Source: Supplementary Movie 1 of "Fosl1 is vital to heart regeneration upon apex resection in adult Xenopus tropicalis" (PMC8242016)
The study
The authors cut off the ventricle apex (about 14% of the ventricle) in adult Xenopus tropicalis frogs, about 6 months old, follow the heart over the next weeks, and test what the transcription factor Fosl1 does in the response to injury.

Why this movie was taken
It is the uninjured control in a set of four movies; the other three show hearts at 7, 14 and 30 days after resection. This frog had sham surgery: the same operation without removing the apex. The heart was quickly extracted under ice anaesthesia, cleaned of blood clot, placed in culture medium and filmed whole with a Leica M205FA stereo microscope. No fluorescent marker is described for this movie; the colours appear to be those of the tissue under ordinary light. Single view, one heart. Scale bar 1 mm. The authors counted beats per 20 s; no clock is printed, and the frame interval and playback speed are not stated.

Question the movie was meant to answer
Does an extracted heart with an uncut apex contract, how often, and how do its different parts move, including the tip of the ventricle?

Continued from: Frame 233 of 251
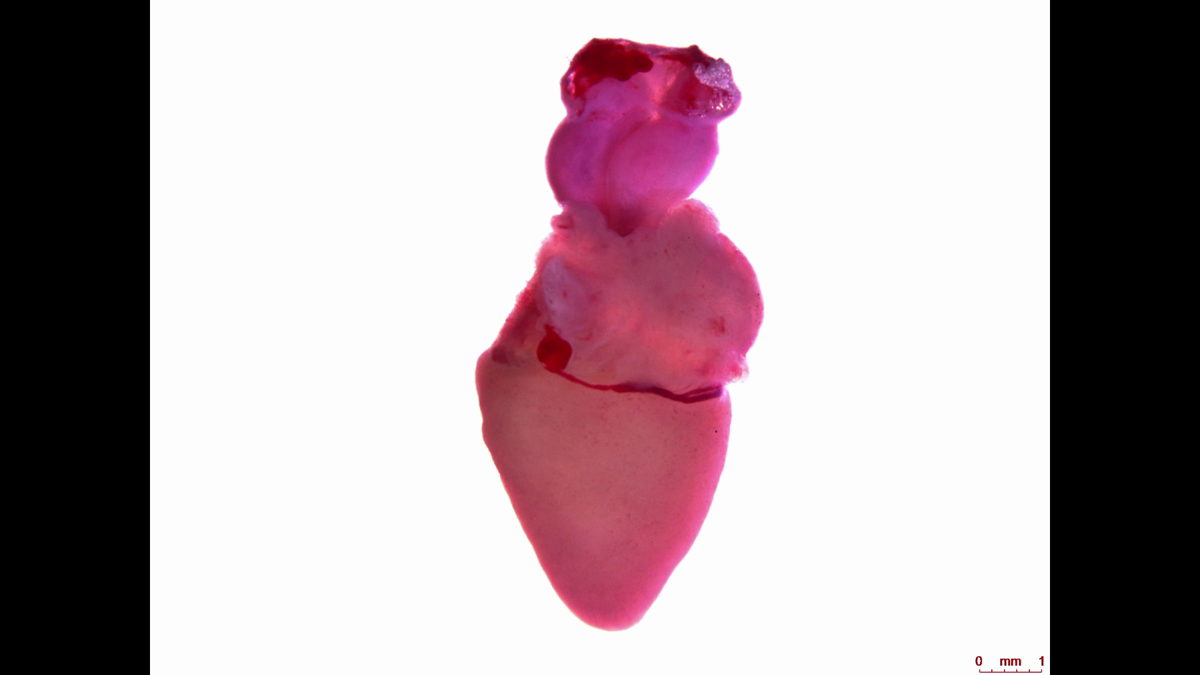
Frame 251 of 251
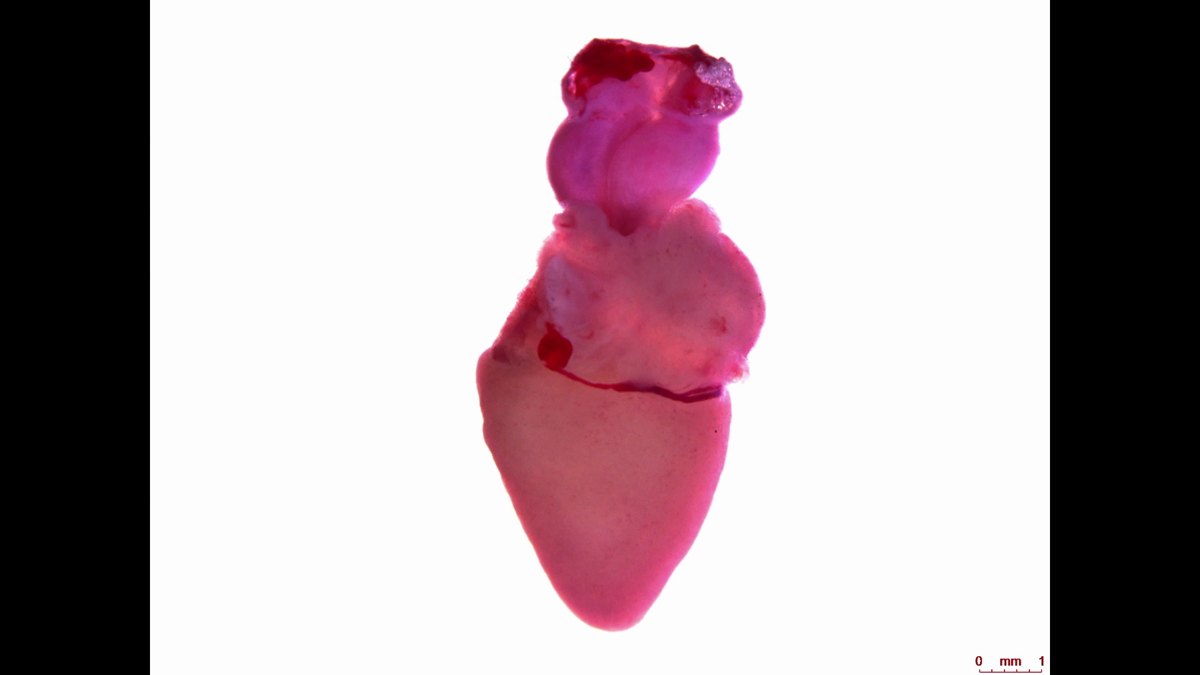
The heart completes one more beat, and its near-identical start and end positions fit a pacemaker period still near 18 frames. This beat begins about thirteen cycles after the first, so automaticity has held without nerves. The arterial end drops about 0.15 mm toward the ventricle, mostly within about three frames, stays down briefly, then recovers over roughly ten. Fast calcium release and slower relaxation in atrial muscle probably account for this asymmetry.

The apex swings about 0.2 mm sideways with the pull, then crosses about 0.1 mm past rest as recovery proceeds. Meanwhile the clot-marked side of the groove rises about 0.1 mm. The ventricle keeps its width. The distance from that side to the tip first falls by about 0.06 mm and then grows slightly past rest, while the opposite flank shortens by about 0.12 mm, or 3%, before recovering. The ventricle therefore looks more tugged and tilted than squeezed, though weak, uneven contraction could contribute to the shortening and an out-of-plane tilt could hide more.

This control therefore shows rhythmic, probably atrial beating with a tip that moves each cycle. It does not establish ventricular contraction, and without a clock it gives no firm beat rate.

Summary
The isolated heart beats without nerves or circulation, so its own pacemaker cells, probably in the sinus venosus, must be setting its rhythm. It makes 14 contractions in 251 frames, spaced near 18 frames. In each beat, the arterial end is pulled about 0.15-0.17 mm toward the ventricle, the broad chamber (probably atrial) darkens and shortens from both ends by about 5% in all, and recovery takes nearly twice as long as the pull. This fits fast calcium release and slower reuptake in atrial muscle.

The first cycle runs from frame 1 to 18 and peaks at frame 8; the last peaks at frame 240. At each peak the ventricle turns on its base by roughly 4 degrees: its clot-side shoulder rises about 0.15 mm and the apex swings about 0.2 mm sideways. The apex then crosses about 0.1 mm past rest as the clot-marked side of the groove rises. The ventricle stays about 4 mm wide, but its opposite flank shortens by about 0.12 mm (3%) and recovers. Its resting size is almost the same at the end, so contracture or swelling is not evident. A slow lean shifts the arterial end about 0.35 mm sideways over the film while the apex stays nearly in place, probably because the heart settles in the dish.

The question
The movie answers this partly. The heart does contract rhythmically, about once per 18 frames. A true rate needs a frame interval. If the film spans the 20 s in which beats were counted, 14 beats would be about 42 per minute, just below the mean rates of 46-62 reported for anaesthetised *X. tropicalis* by ultrasound (PMC9926761). The parts move differently: the broad chamber shortens along the heart's length, the arterial end is carried with it, the ventricular base rocks, and the uncut tip swings sideways and lifts only about 0.06 mm. The tip moves in every beat, but the movie does not show that its own muscle shortens. Tugging, tilting or weak contraction could each explain the small change on one flank.

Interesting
1. The ventricle shows no distinct squeeze while the probable atria beat steadily. In the heart filmed 30 days after resection, by contrast, the ventricular tip rises about 0.2 mm in a separate step just after the arterial end is pulled. The sham heart could have atrioventricular block, or excited muscle that contracts weakly after cooling or with little filling. I am confident that no comparable step occurs here, but not of the cause. Voltage and calcium mapping with ventricular pacing would separate failed conduction from failed contraction.

2. The surface of the ventricle deforms unevenly. In the beat after frame 18, the basal half shortens by about 4% while the half near the tip lengthens by about 3%. A tilt toward or away from the viewer would produce such opposite changes; uneven muscle tension could too. The motion is fairly certain; its origin is not. Tracking surface strain in two views, then repeating after silencing or separating the atria, would test it.

3. The beat period stays near 18 frames despite recent ice anaesthesia, with at most a slowing of 2-3% toward the end, close to the limit of about seven distinct images per beat. The pacemaker may already be at a stable temperature, or the film may be too short to reveal rewarming. I am fairly sure of the regularity. Longer timed recordings with a bath thermometer would distinguish these.

